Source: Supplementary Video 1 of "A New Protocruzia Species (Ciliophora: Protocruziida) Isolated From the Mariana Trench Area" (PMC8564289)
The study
The authors isolate a small marine ciliate, Protocruzia marianaensis (about 30 µm long), from deep-sea sediment collected at about 3,100 m, grow it in the laboratory, describe its form and gene sequence, and compare cells kept at atmospheric pressure with cells exposed to 320 bar for 12 h.

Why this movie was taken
It is the atmospheric-pressure (control) recording; a companion movie shows cells after the pressure treatment. For the experiment, cultures were adapted for 2 days at 4°C in the dark, and cells were held in medium with bacteria and examined under a Leica inverted microscope. The view is a single panel of what appears to be transmitted light, with no fluorescent marker, so colours report no label. No clock or scale bar is visible in the frames supplied; frame interval, magnification and whether playback is real time are not stated. The paper does not label individual objects in the frames.

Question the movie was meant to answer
How do the cells behave and move, if at all, at atmospheric pressure?

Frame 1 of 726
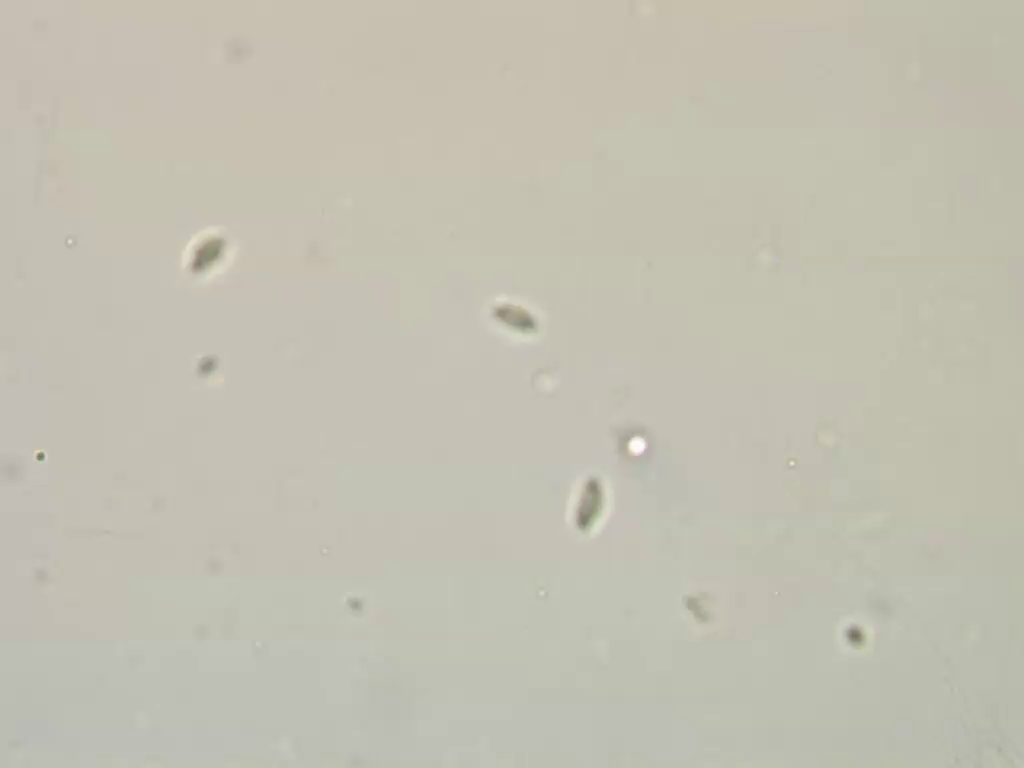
Protocruzia marianaensis is a single-celled bacterivore, about 30 µm long, that here lives with its bacterial food at atmospheric pressure, far below the roughly 310 bar of its home sediment. In ciliates generally, rows of cilia driven by dynein sliding along axonemal microtubules propel the cell, while specialised oral cilia sweep bacteria toward the mouth. Membrane potential and calcium entry set beat direction, so a cell can glide, stop, back up or turn. High pressure is known from other cells to disturb microtubules and membranes, which is why motility is a sensible readout; this control shows what the cells do without that stress.

Three elongated bodies, most likely the ciliates, keep a smooth, tapered outline with dense, granular-looking interiors, so they appear intact rather than swollen or burst. The granularity probably reflects food vacuoles and other inclusions, but neither nuclei nor cilia are resolved. The cells lie well apart and point in different directions, with no sign of clustering around a shared food patch. The smaller rounded bodies could be ciliates seen end-on or out of focus, other cells, or detritus. One frame cannot say whether any cell is swimming, crawling or resting; displacement relative to the inert particles will decide that.

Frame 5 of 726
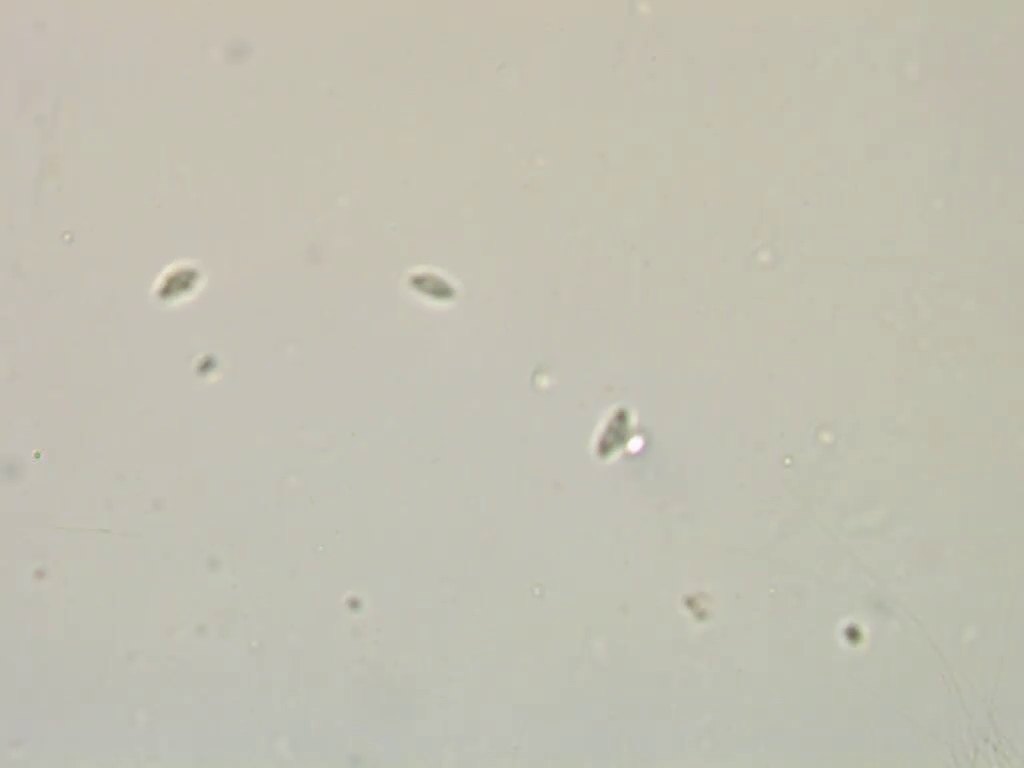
All three elongated *Protocruzia* cells are actively locomoting at atmospheric pressure. Each travels roughly along its own long axis, by about one to two body lengths, and the three headings differ, while the surrounding particles barely shift. A current would have carried everything the same way, so the thrust must come from the cells, probably from coordinated power strokes of their unresolved body cilia. The middle cell goes farthest on a nearly straight path. The other two change heading slightly as they advance, which an uneven ciliary beat across the body could produce. None backs up, so there is no sign of the calcium-driven reversal known in other ciliates.

The cells keep their shape and stay near focus, so they may be skimming a surface, though swimming in a shallow layer would look similar. The lowermost cell comes alongside a bright round body without visibly displacing it; contact is uncertain. The small dark rounded bodies stay put, making them less likely to be swimming ciliates seen end-on.

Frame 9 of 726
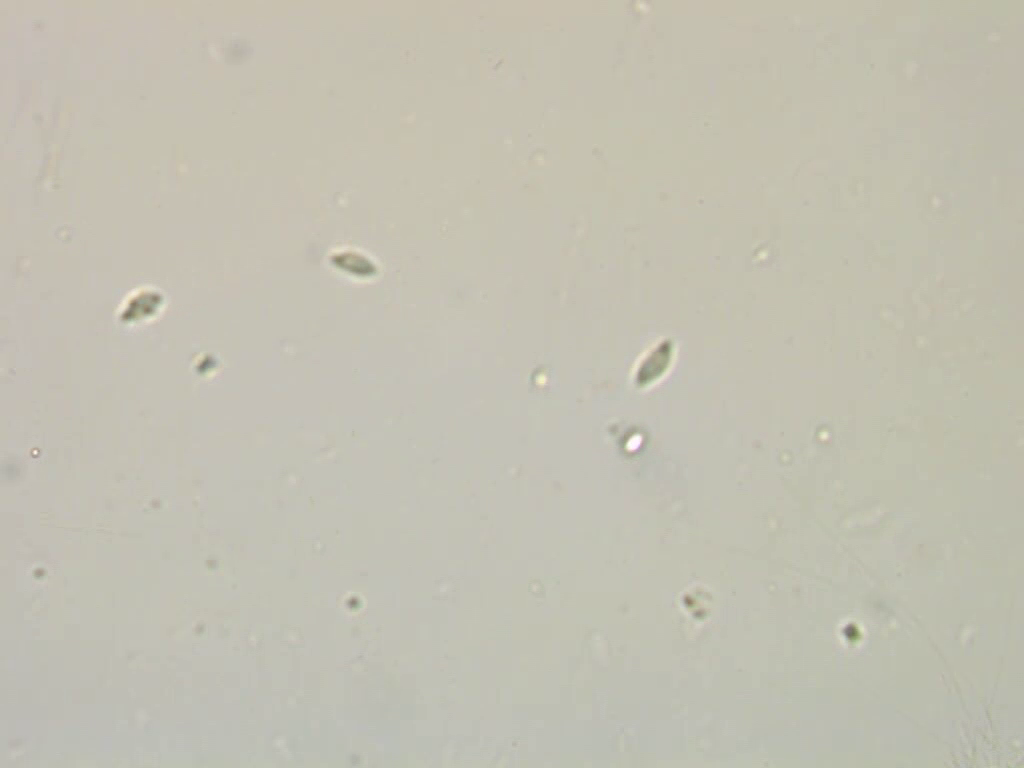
All three *Protocruzia* cells keep swimming forward, each along its long axis, so ciliary thrust is being sustained. The middle cell and the one that was beside the bright body each cover about one and a half body lengths, the leftmost only about one. Individual differences in beat frequency, load or surface drag could explain that; the frames cannot separate them.

The cell beside the bright body moves on past it, turning slightly as it goes, and the body stays put. The encounter therefore did not become attachment, capture or an avoiding reaction. In *Paramecium*, a touch at the front opens calcium channels and reverses the beat; here, any contact was along the flank and perhaps too weak to do so. The small dark particle left behind was probably hidden under the cell, though expelled waste is possible.

The leftmost cell's inclusions look more distinct, probably from slight rolling or refocusing. All three cells standing still together at the very end suggests a repeated video frame, not a shared pause.

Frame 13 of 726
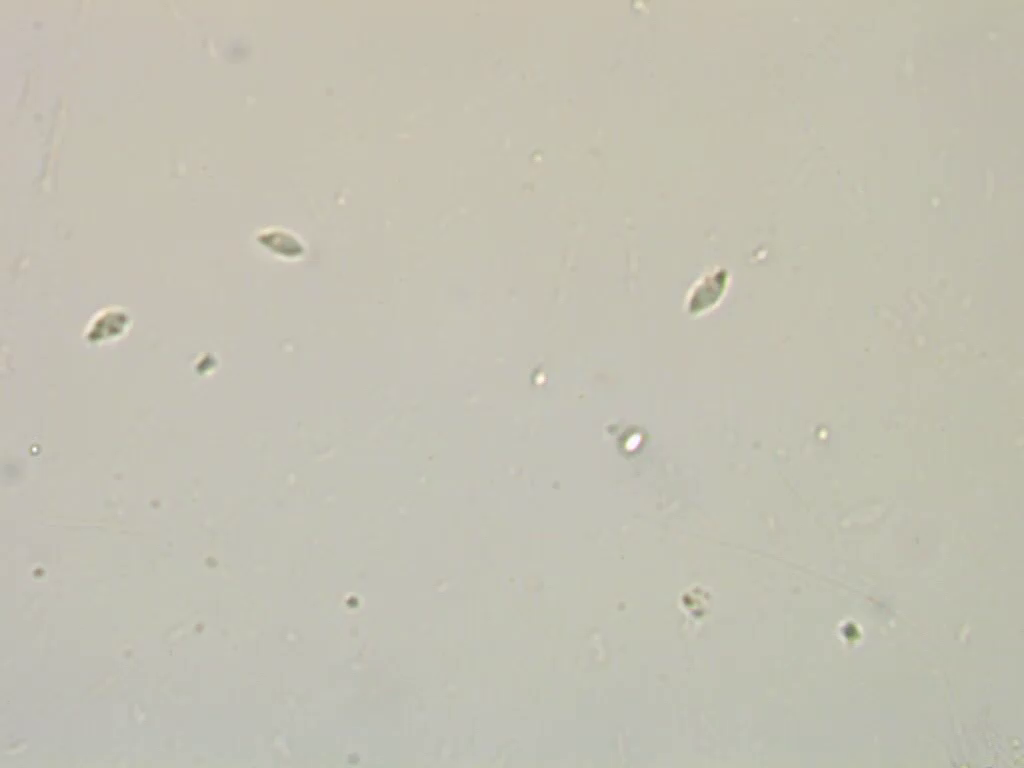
All three *Protocruzia* cells swim on forward, each keeping the same end in front, so the ciliary beat holds a steady direction along the body's anterior–posterior axis. The cell that passed the bright body covers nearly two body lengths, the middle cell about one and a half and the leftmost less than one, while the particles stay put. The leftmost has now lagged over two intervals, which suggests a lasting difference between cells, perhaps in beat frequency or contact with the surface, rather than a brief hesitation.

The leftmost cell's dark inclusions stay distinct throughout, which makes a passing roll a weaker explanation than stable focus or a real load of food vacuoles; one cell cannot link that load to its slowness. The middle cell carries a pale spot that could be a vacuole or a nucleus. The fastest cell's front now lies less than a body length from a small particle, but it shows no slowing or reversal. The shared standstill at the end again looks like a repeated frame.

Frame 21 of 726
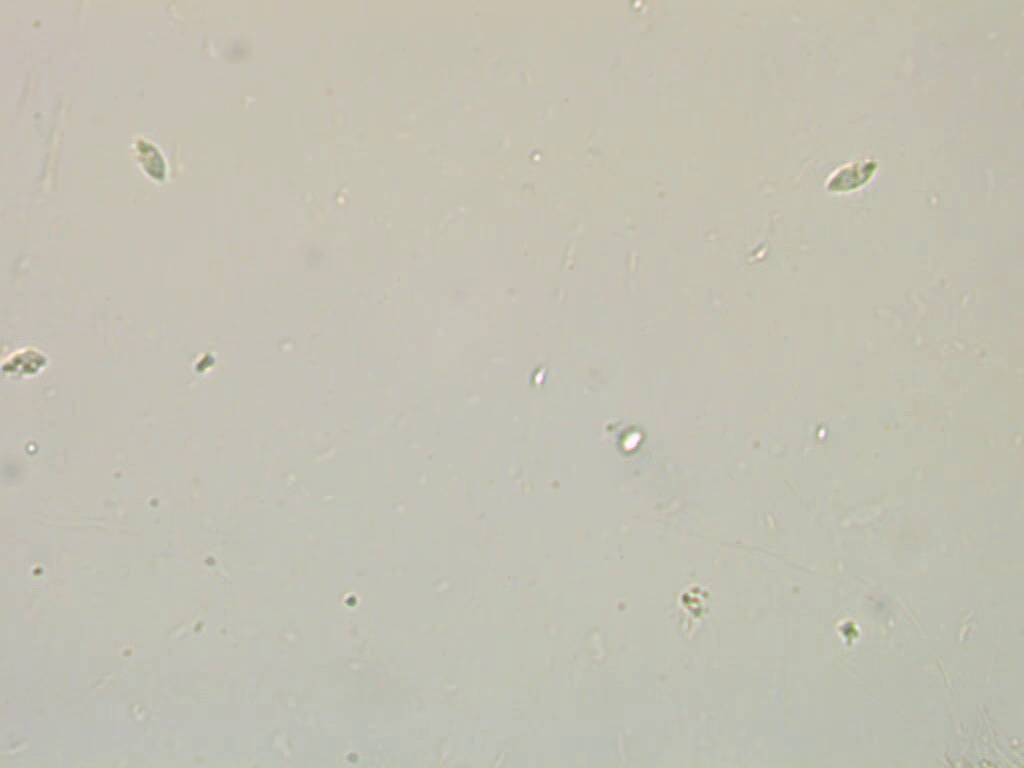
The three *Protocruzia* cells keep cruising forward, and their paths now bend. Over an interval twice as long as the last, the fastest cell covers about three and a half body lengths, the middle one three and the leftmost nearly two. Their speeds are therefore holding steady, and the leftmost stays slow. The middle cell curves by about 40° and the others by roughly 20°, all clockwise as viewed, without stopping or backing up. A shared turning sense probably reflects the inherent asymmetry of the ciliary and oral apparatus, with drag near a surface turning it into an arc, but three cells over a short stretch could agree by chance.

The fastest cell passes the small particle ahead of it along or over its flank, leaving it in place with no visible slowing or reversal. As at the bright body, the encounter triggered neither an avoiding reaction nor attachment. The leftmost cell reaches the edge of the field with its inclusions still distinct; their extra crispness is partly a sharper video frame.

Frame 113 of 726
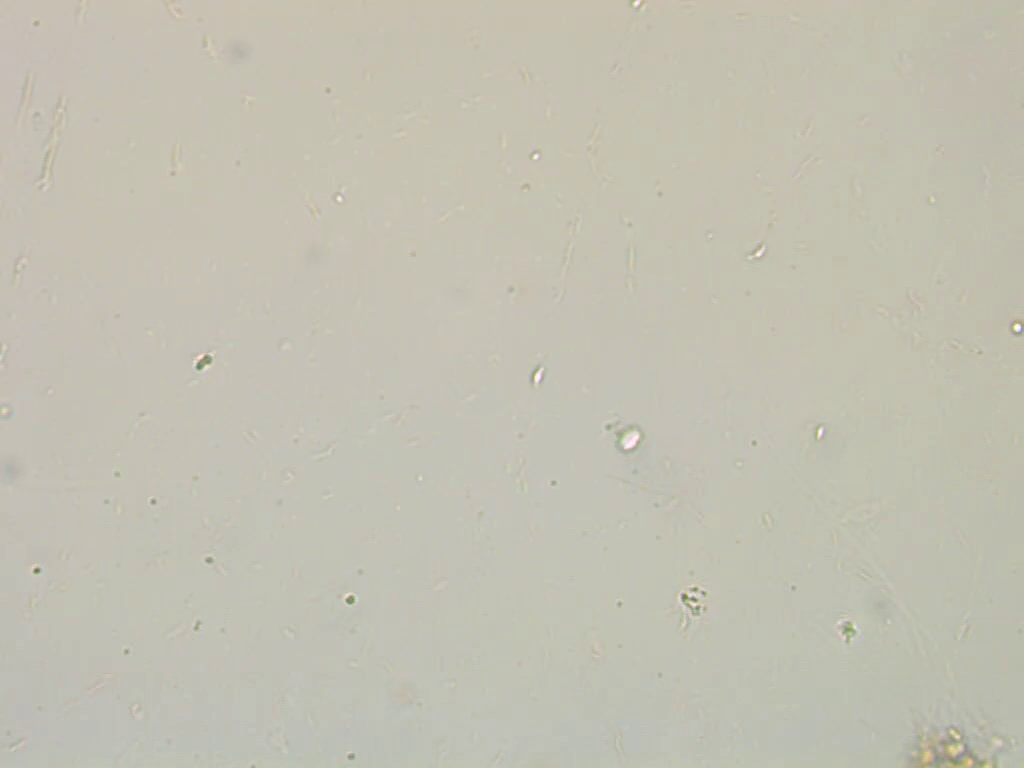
All three *Protocruzia* cells keep cruising until they swim out through the edges of the field, all within roughly the first tenth of the interval, and none is seen again. The leftmost slips over the edge it had already reached. The middle cell continues its clockwise bend and leaves across the upper margin, while the fastest, also bending clockwise, leaves at the side. They keep moving and stay intact to the edge, so the area empties by swimming, not by cells stopping, bursting or sinking out of focus. The emptiness that follows reflects roaming by sparse cells.

What still moves appears passive. A small refractile sphere drifts somewhat less than one cell length and out of view, another enters from the opposite side, and a granular clump, probably bacteria and debris, creeps in from a corner. All share a broadly similar direction, which suggests weak flow; ciliates tugging at the clump out of view are a less likely cause. Most other particles stay put and are probably attached, so their stillness alone could not rule out a current earlier. The cells' speed and diverging headings still show self-propulsion.

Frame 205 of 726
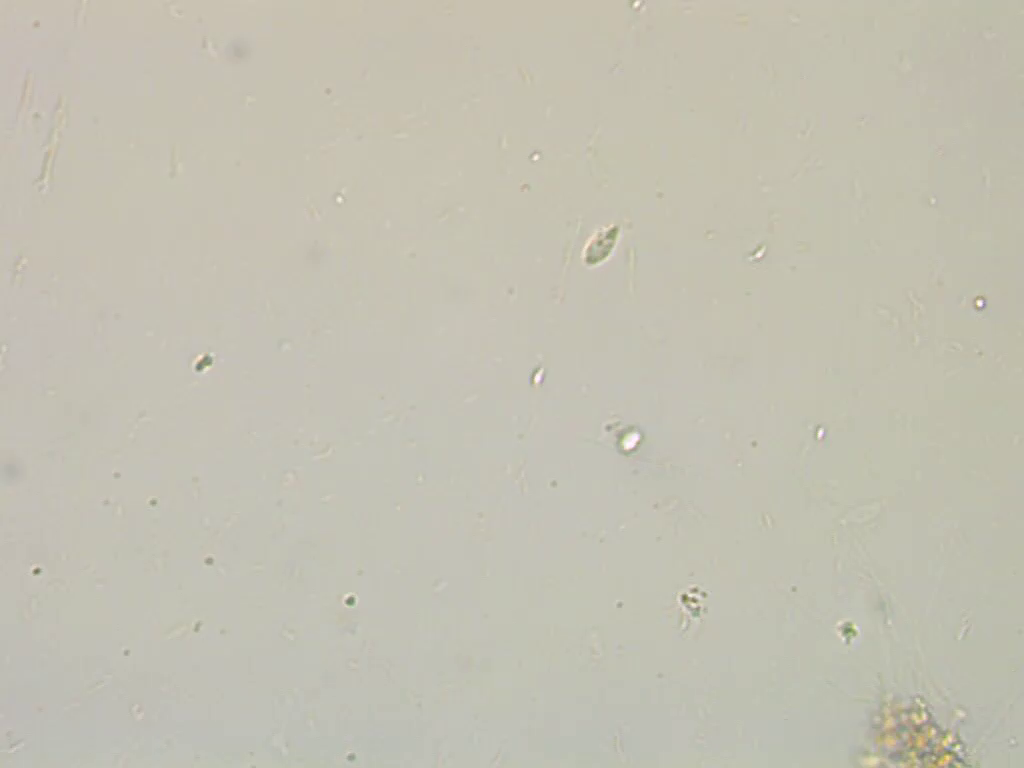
A single *Protocruzia* cell swims in across the side edge about two thirds of the way through the interval, after a long empty stretch, so swimming continues under control conditions. It could be one of the three earlier cells returning or a new one.

The narrower end leads throughout. The cell first crosses on a nearly straight path at about a third of a body length per frame, which at roughly 30 µm per cell is some 10 µm per frame. It then turns clockwise through about 100° in a short arc, dropping to well under half that speed at the sharpest part before picking up again. Its heading changes continuously and no backing up is seen. Clockwise is the turning sense of the earlier three, which strengthens the idea of a built-in asymmetry in thrust. A fine fringe lies along the left flank just behind the pointed end, as viewed. It is probably the oral cilia, and would be one candidate for that asymmetry.

The refractile sphere and the granular clump both creep about one body length in the same direction, supporting weak flow. The cell travels roughly forty times faster than the sphere, so drift cannot account for its motion.

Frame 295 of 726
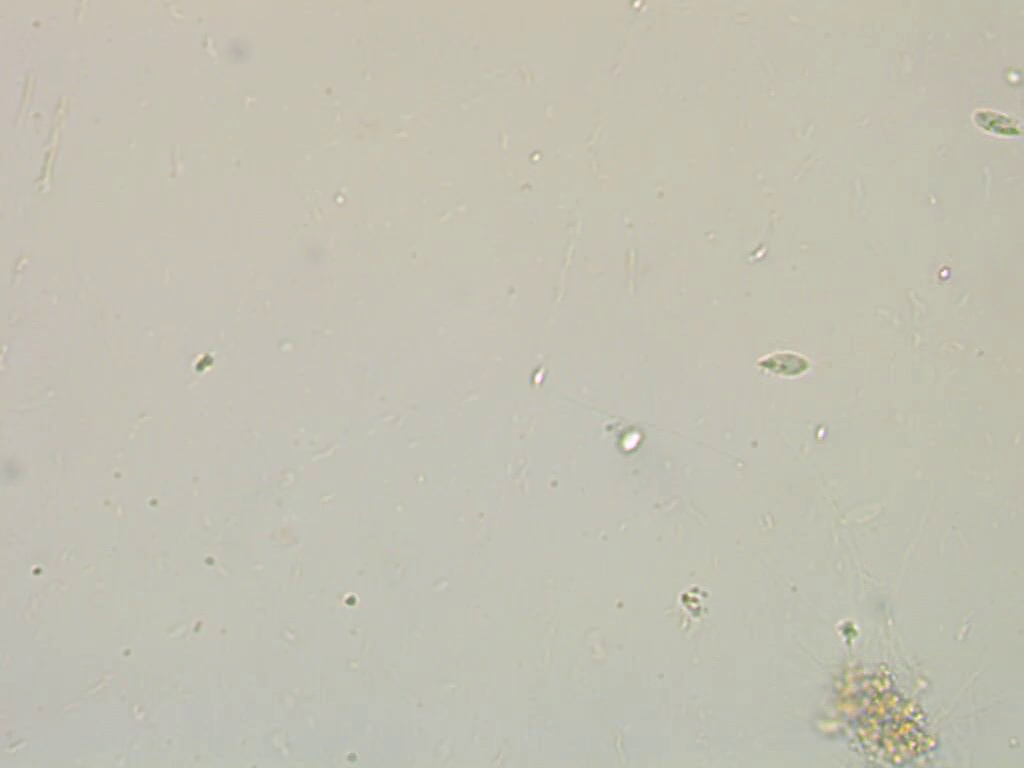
*Protocruzia* cells alternate sustained runs with near-stops in which they swing to a new heading. The earlier cell runs on about eight body lengths and leaves. A second cell swims in from the lower edge, almost halts, and swings clockwise by about 70° while the other cell keeps moving, so this is no playback pause. It then crosses the field in gentle arcs that bend both ways at a near-steady pace, passing between the bright body and a granular cluster.

Near the far edge the same cell slows again and pivots clockwise almost on the spot, its tip reaching a drifting sphere after the slowing had begun. It has turned more than 100° when the interval ends. Forward progress falls to nearly zero in both pivots. Any backward slip is at most about a tenth of a body length.

Cilia-like projections fringe the left flank behind the pointed tip, as viewed, and stay on that side, so the cell is not rolling and is probably gliding over a surface. Both pivots turn away from the fringe. *Paramecium* is reported to turn away from its oral side, and weak stimuli can reorient it without backing [PMC8208649]; a similar partial change in ciliary beat is plausible here, but its trigger is not shown.

A third cell enters from the side edge late on.

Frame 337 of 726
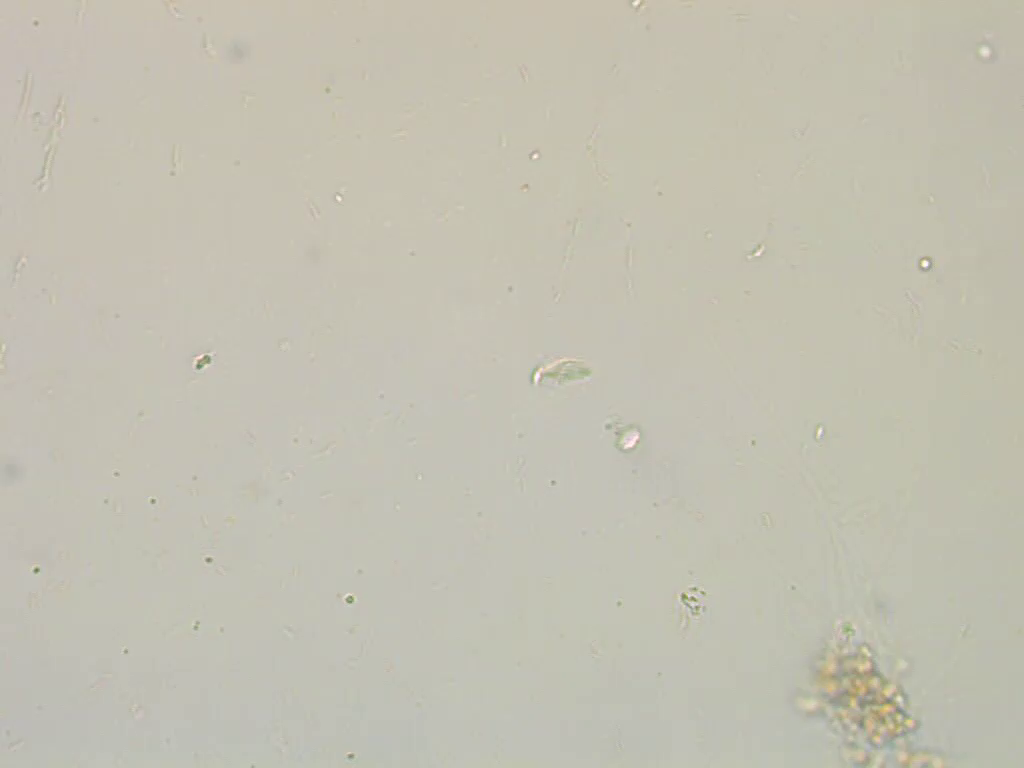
Two *Protocruzia* cells now show how turns differ in pace. The cell that began pivoting at the edge completes a tight clockwise U-turn within little more than a body length, then swims back into the field, pointed end first. Soon it turns clockwise again through about 80°, this time at reduced speed but without stopping, and runs straight. The other cell, which entered from the side, bends clockwise through about 100° on a wider arc with little loss of speed and swims out of view. Clockwise turns predominate, which fits a built-in bias. The sharpest of them costs the most forward speed, as expected if part of the ciliary coat stops contributing thrust. No clear backing up is seen.

The returning cell crosses the drifting sphere without carrying it along, and ends with its front over a small particle, outcome unknown.

Late on, fine lengthwise lines appear on this cell and its inclusions fade, so focus probably lies on its surface; the lines may be ciliary rows or cortical ridges. Hair-like projections stand out below the front on the cell's left side, the same side as before. They are probably oral cilia, and the cell has evidently not rolled over, which supports gliding on a surface.

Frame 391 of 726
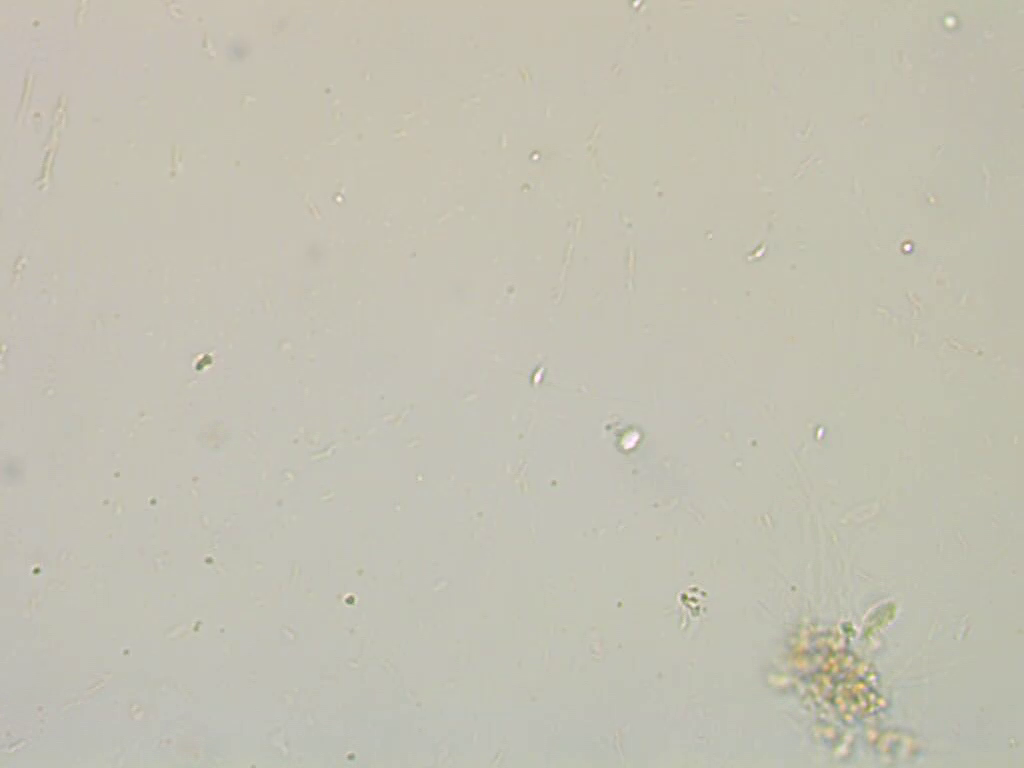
The tracked *Protocruzia* cell steers in both directions within one run, but in two different ways. It passes the small particle that lay under its front without moving it, then curves counterclockwise through about 80° at full pace. Later it slows almost to a halt, swings clockwise by about 60°, and speeds up again before leaving through the side edge near the lower corner. No clear backing up is seen. So gentle arcs can go either way at cruising speed, while this near-stop again turned clockwise, away from the flank that bears the ciliary fringe. The bias therefore seems to belong to the sharp turns. A local drop in ciliary thrust on one side would explain the swing, and uneven beating could produce the gentle arcs.

Another cell comes in at the upper margin, cuts across the corner and goes out at the side. Later one, possibly the same, enters from that side and swims three to four body lengths to the granular clump, ending against or above its edge. Feeding there is plausible, but the encounter could be chance. Sphere and clump creep about half a body length.

